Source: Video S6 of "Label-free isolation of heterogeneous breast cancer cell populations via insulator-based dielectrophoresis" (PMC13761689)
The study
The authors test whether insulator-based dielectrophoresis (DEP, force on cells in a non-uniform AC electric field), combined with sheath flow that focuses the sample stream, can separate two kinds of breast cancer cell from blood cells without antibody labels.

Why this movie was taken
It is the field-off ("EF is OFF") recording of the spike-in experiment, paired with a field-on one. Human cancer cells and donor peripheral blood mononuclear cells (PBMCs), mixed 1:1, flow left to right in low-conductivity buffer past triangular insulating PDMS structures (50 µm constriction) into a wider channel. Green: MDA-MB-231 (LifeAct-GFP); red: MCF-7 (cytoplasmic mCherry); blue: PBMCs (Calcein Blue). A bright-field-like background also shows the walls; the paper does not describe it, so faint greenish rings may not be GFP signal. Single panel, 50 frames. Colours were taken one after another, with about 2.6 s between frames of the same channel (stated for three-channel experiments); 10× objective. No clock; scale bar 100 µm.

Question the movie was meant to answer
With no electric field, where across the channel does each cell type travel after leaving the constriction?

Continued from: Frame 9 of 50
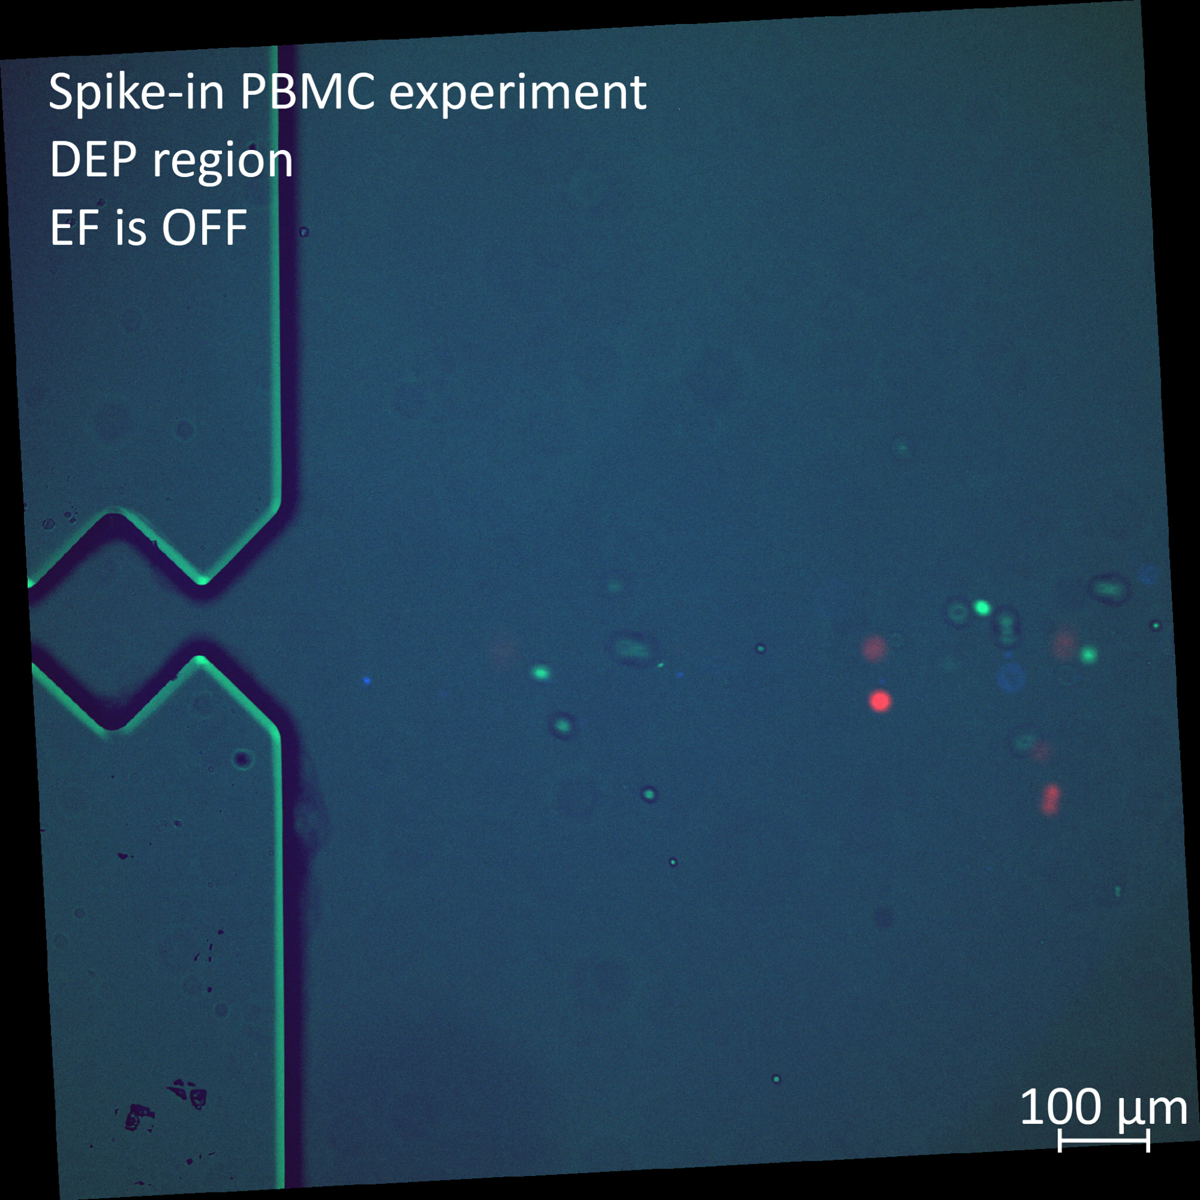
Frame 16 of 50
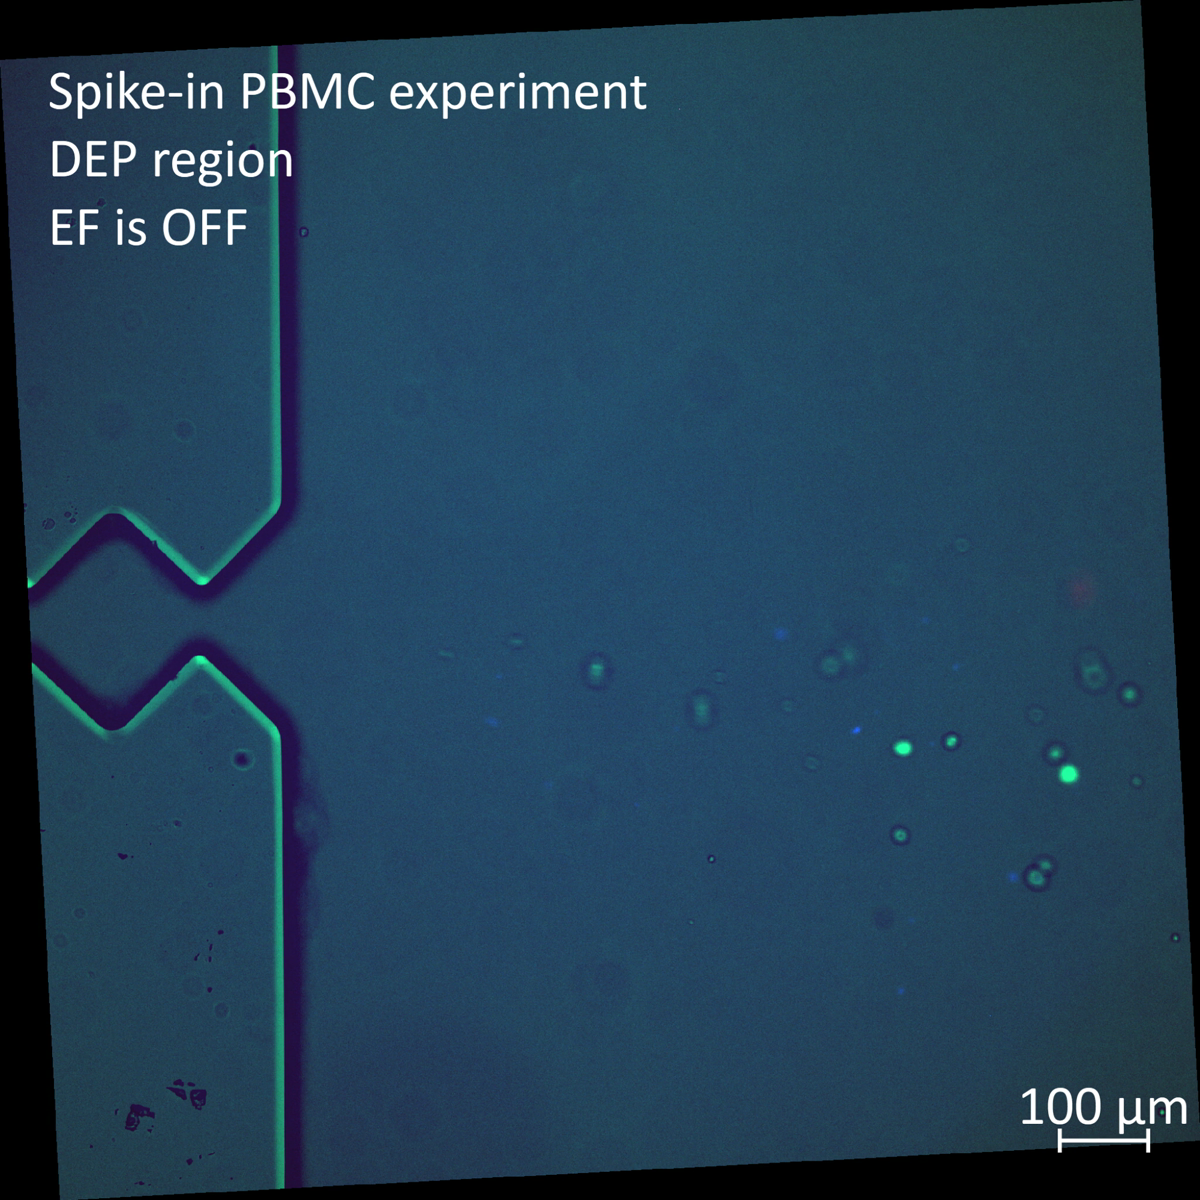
The flow keeps mixing the cell types, but the later sets differ somewhat. Early in this interval both lines reached similar outer paths: mCherry MCF-7 ranged from just across the axis to about 350 µm off it on the usual side, where one dim cell travelled near a bright LifeAct-GFP MDA-MB-231 cell at about 370 µm. They included a three-lobed MCF-7 group, either adherent or overlapping. In the later sets, visible MCF-7 cells stay within about 90 µm of the axis, while MDA-MB-231 cells reach about 300 µm. Now one dim MCF-7 lies about 30 µm across the axis, and the two brightest MDA-MB-231 cells lie about 145 and 175 µm off it. A lean of MCF-7 toward the axis is therefore possible, though the overlap is large and the counts small.

Calcein Blue specks range from near the axis to about 420 µm off it, repeatedly beyond the cancer cells. If these are PBMCs, size may contribute: a smaller cell's centre can pass closer to the constriction wall, and the expansion magnifies that offset. Debris would behave similarly.

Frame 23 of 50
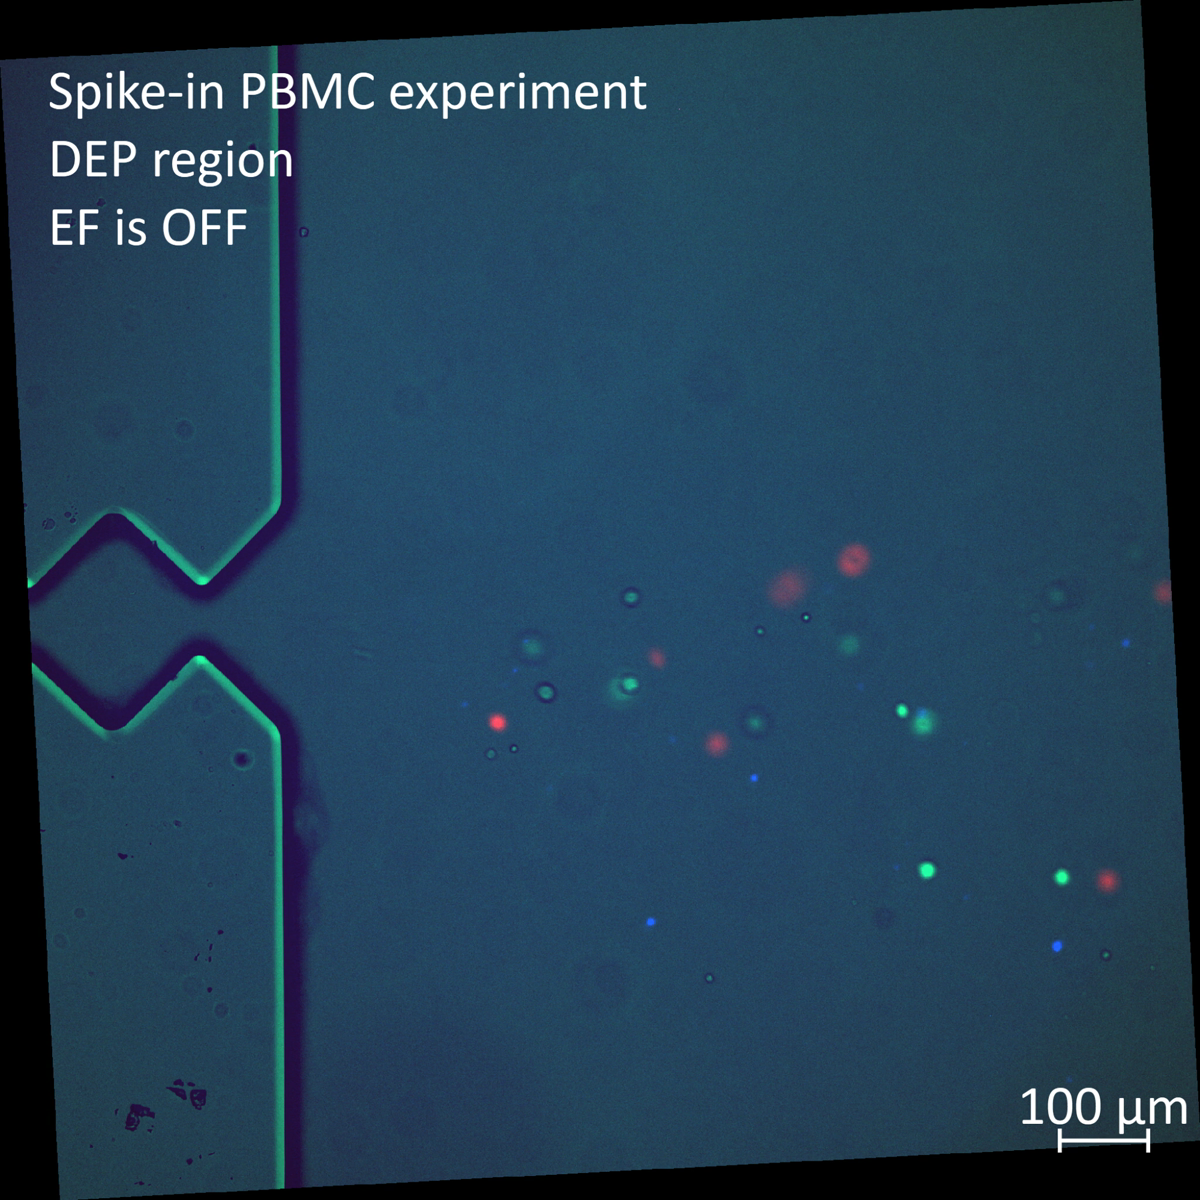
With no field, flow again carries MCF-7 and MDA-MB-231 cells along shared paths, and the narrowing of MCF-7 did not last. mCherry MCF-7 cells now range from about 70 µm across the axis to 295 µm off it on the usual side, where one travels almost level with a bright LifeAct-GFP MDA-MB-231 cell. Neither type holds the far side alone: a bright GFP cell crossed the axis early, as did a dim, defocused MCF-7 seen partly at the view's edge, about 180 µm across. A far-side ring showing both labels is probably two cells, since the colours were recorded in turn and one moving pair would have shifted between them.

Two faint streaks passed through or just beyond the gap on the axis, supporting sideways spread after the expansion.

MCF-7 clumps roughly 45 µm long or more recurred, making cell adhesion more plausible than repeated chance overlap.

Compact Calcein Blue spots, probably PBMCs, still reach 335–420 µm off-axis, but others remain among the cancer cells. One is already about 340 µm off-axis well upstream, farther out than neighbouring cancer cells, fitting an outer streamline.

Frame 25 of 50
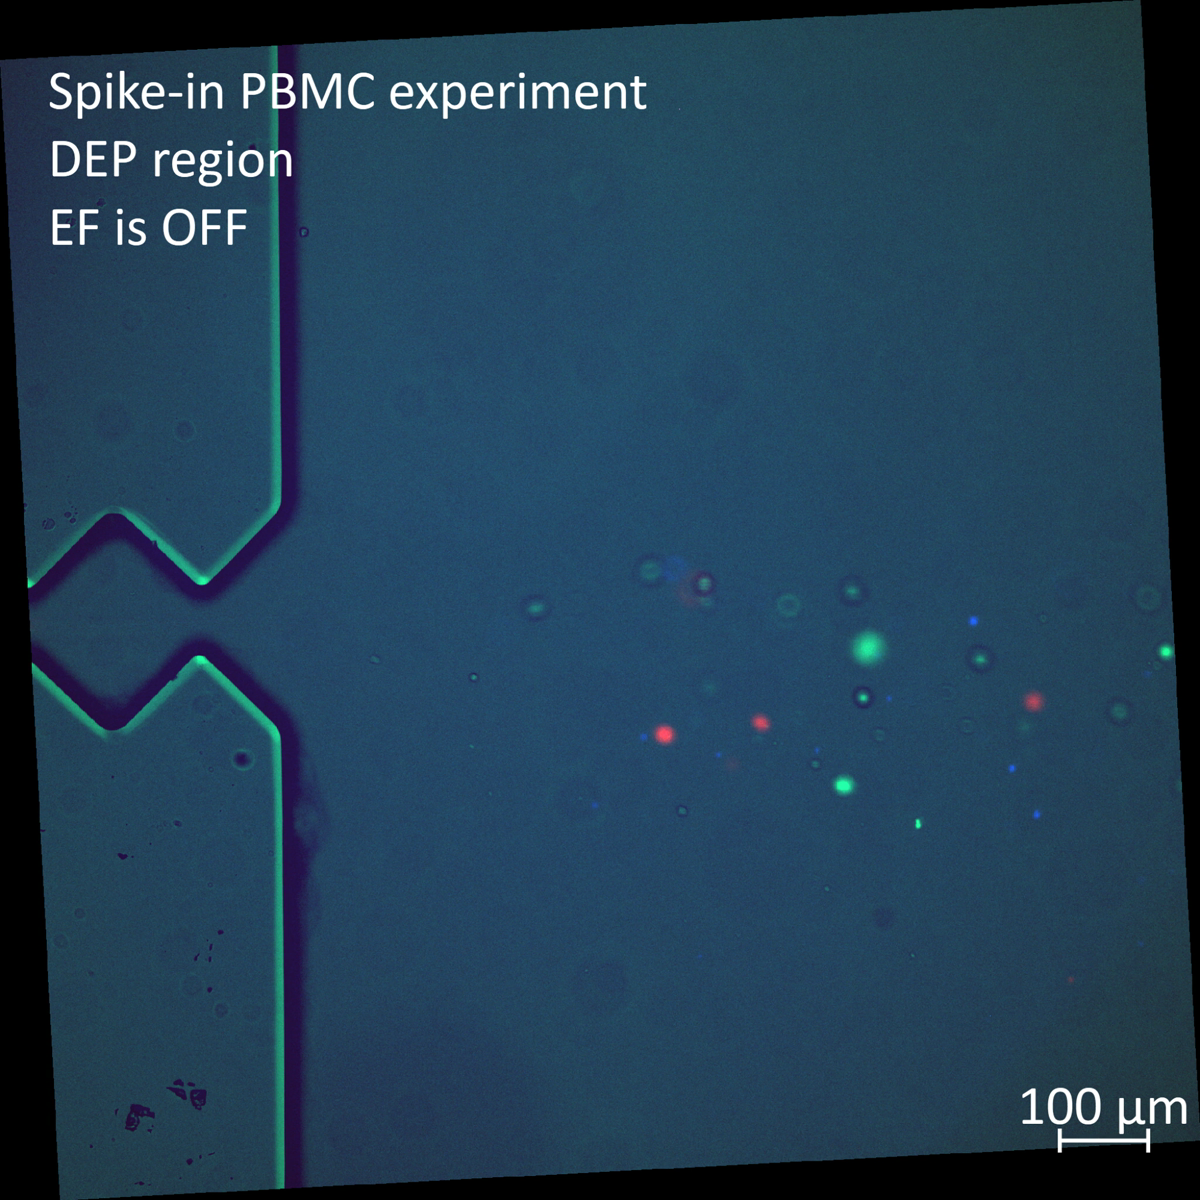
Flow alone again carries an MDA-MB-231 cell as far out as most earlier PBMC candidates, as happened once near the start, which weakens my idea that small size is needed for the outer paths. Midway through, a bright LifeAct-GFP cell travelled about 395 µm off-axis on the usual side and an mCherry MCF-7 about 305 µm, although one Calcein Blue speck lay farther still, near 500 µm. Where a cell enters the constriction probably matters as well as its type.

The current set is again mixed. The brighter MCF-7 cells lie about 95–130 µm off-axis, inside the roughly 35–190 µm range of the larger MDA-MB-231 signals. Compact Calcein Blue spots, probably PBMCs, run from the axis to about 220 µm. A defocused Calcein Blue disc sits about 60 µm across the axis near a dim MCF-7, so probable PBMCs also reach the far side.

Tiny GFP and mCherry specks, about 230 and 410 µm off-axis, may be cancer-cell fragments; I do not count them as intact cells.

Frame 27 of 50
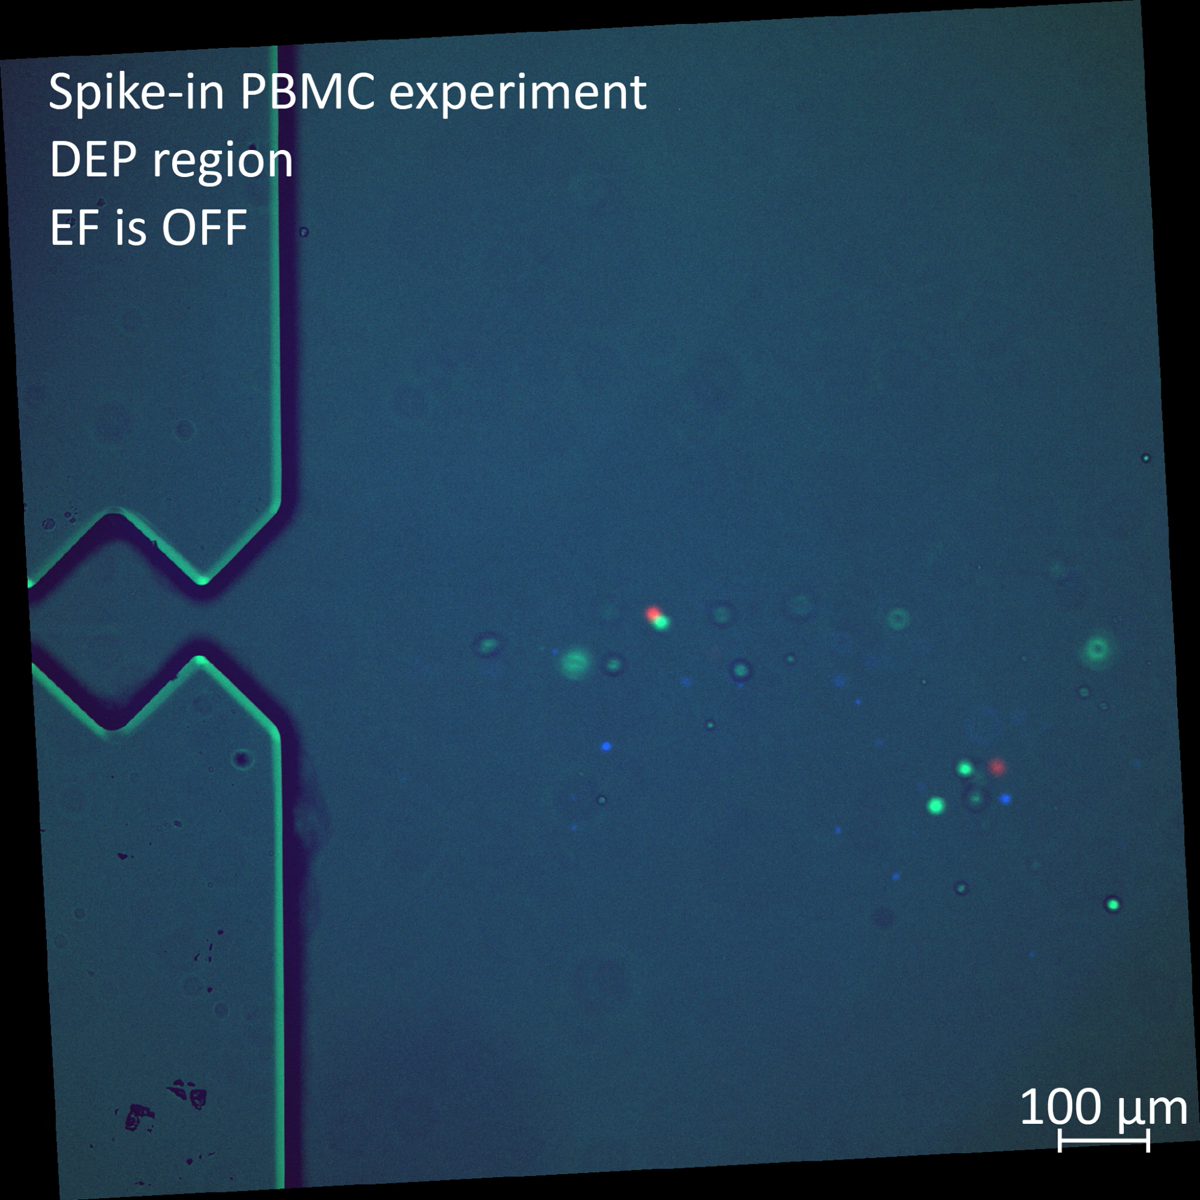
Without a field, flow still carries both cancer lines along shared paths, and another complete turnover of cells does not sort them. Midway through, mCherry MCF-7 cells ranged from about 90 µm across the axis to 225 µm off it on the usual side. Bright LifeAct-GFP MDA-MB-231 cells now run from the axis to about 320 µm. Compact Calcein Blue spots, probably PBMCs, lie about 140 and 200 µm off-axis among them, with fainter specks farther out.

An MCF-7 and an MDA-MB-231 signal touch on the axis, but this is probably not a mixed doublet. Because colours were recorded in turn, a joined pair in moving fluid should appear displaced between channels; two cells may simply have passed the same spot at different moments.

Midway through, two MCF-7 cells about 25 µm apart, seen in one channel with a gap between them, travelled close together without visible attachment.

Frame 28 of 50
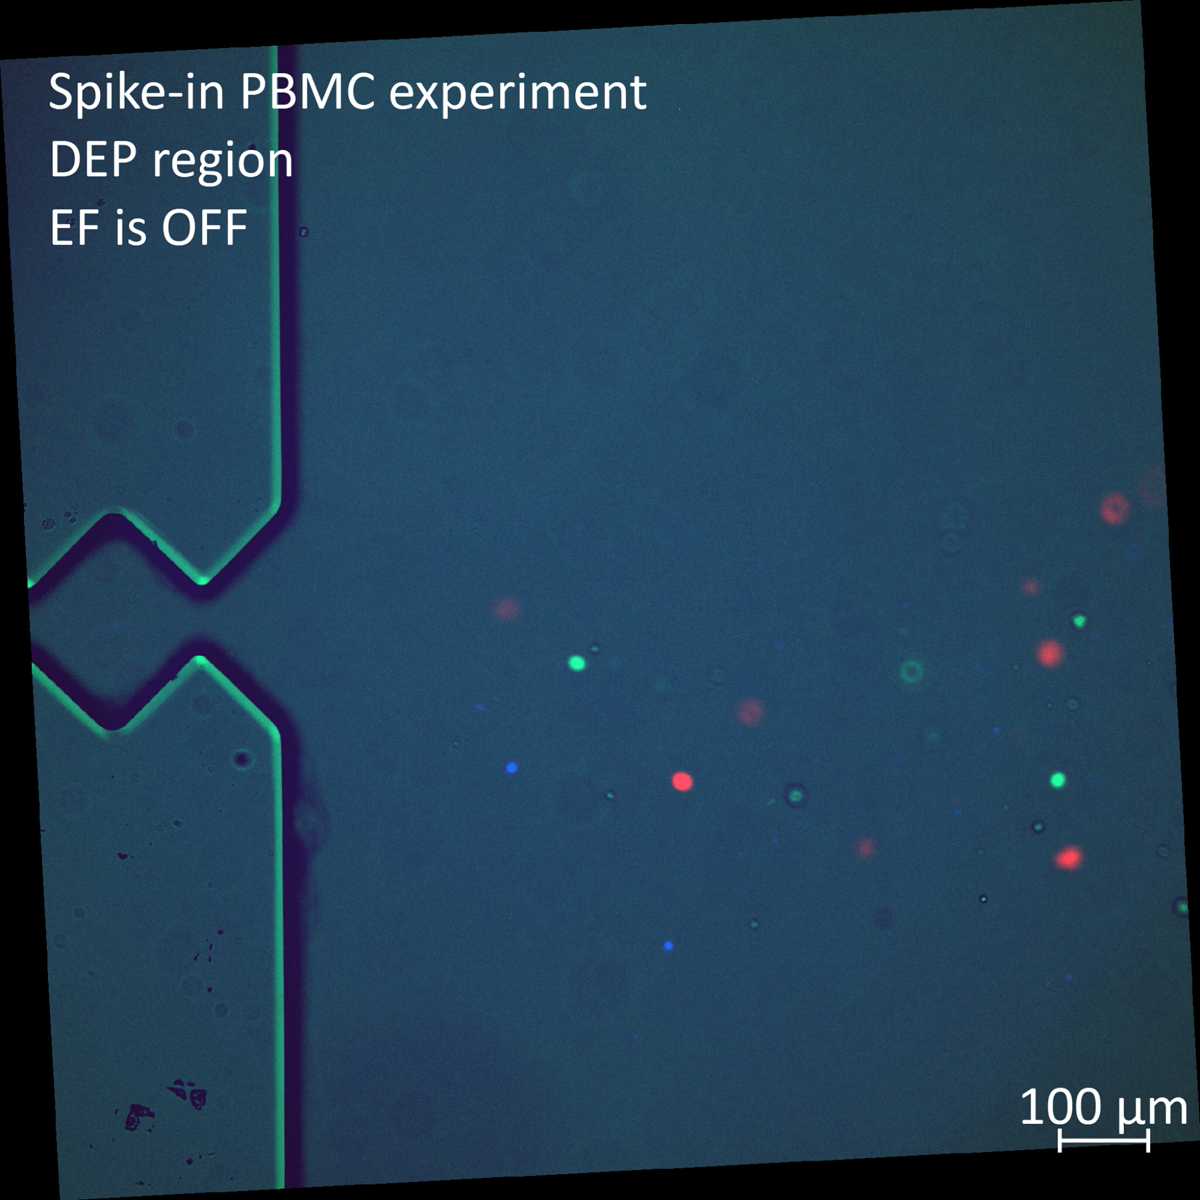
With no field to steer them, the flow replaces a mostly LifeAct-GFP set with one dominated by mCherry MCF-7 cells, again suggesting irregular delivery. The new MCF-7 cells span nearly the whole fan, from about 150 µm across the axis to 270 µm off it on the usual side. The three bright MDA-MB-231 cells lie within that range, between the axis and about 185 µm off it.

The MCF-7 signals farthest across the axis approach the widest excursion I have noted on that side, and they are dim or ring-like, as several earlier far-side cells were. Travel depth may therefore influence which side a cell takes, but equally dim MCF-7 cells on the usual side show that it cannot be the only factor.

The outermost MCF-7 signal on the usual side is elongated, about 30 µm long, while another equally far downstream is round, so it is probably a doublet. Compact Calcein Blue spots, probably PBMCs, lie about 170 and 370 µm off-axis, the second again beyond the cancer cells.

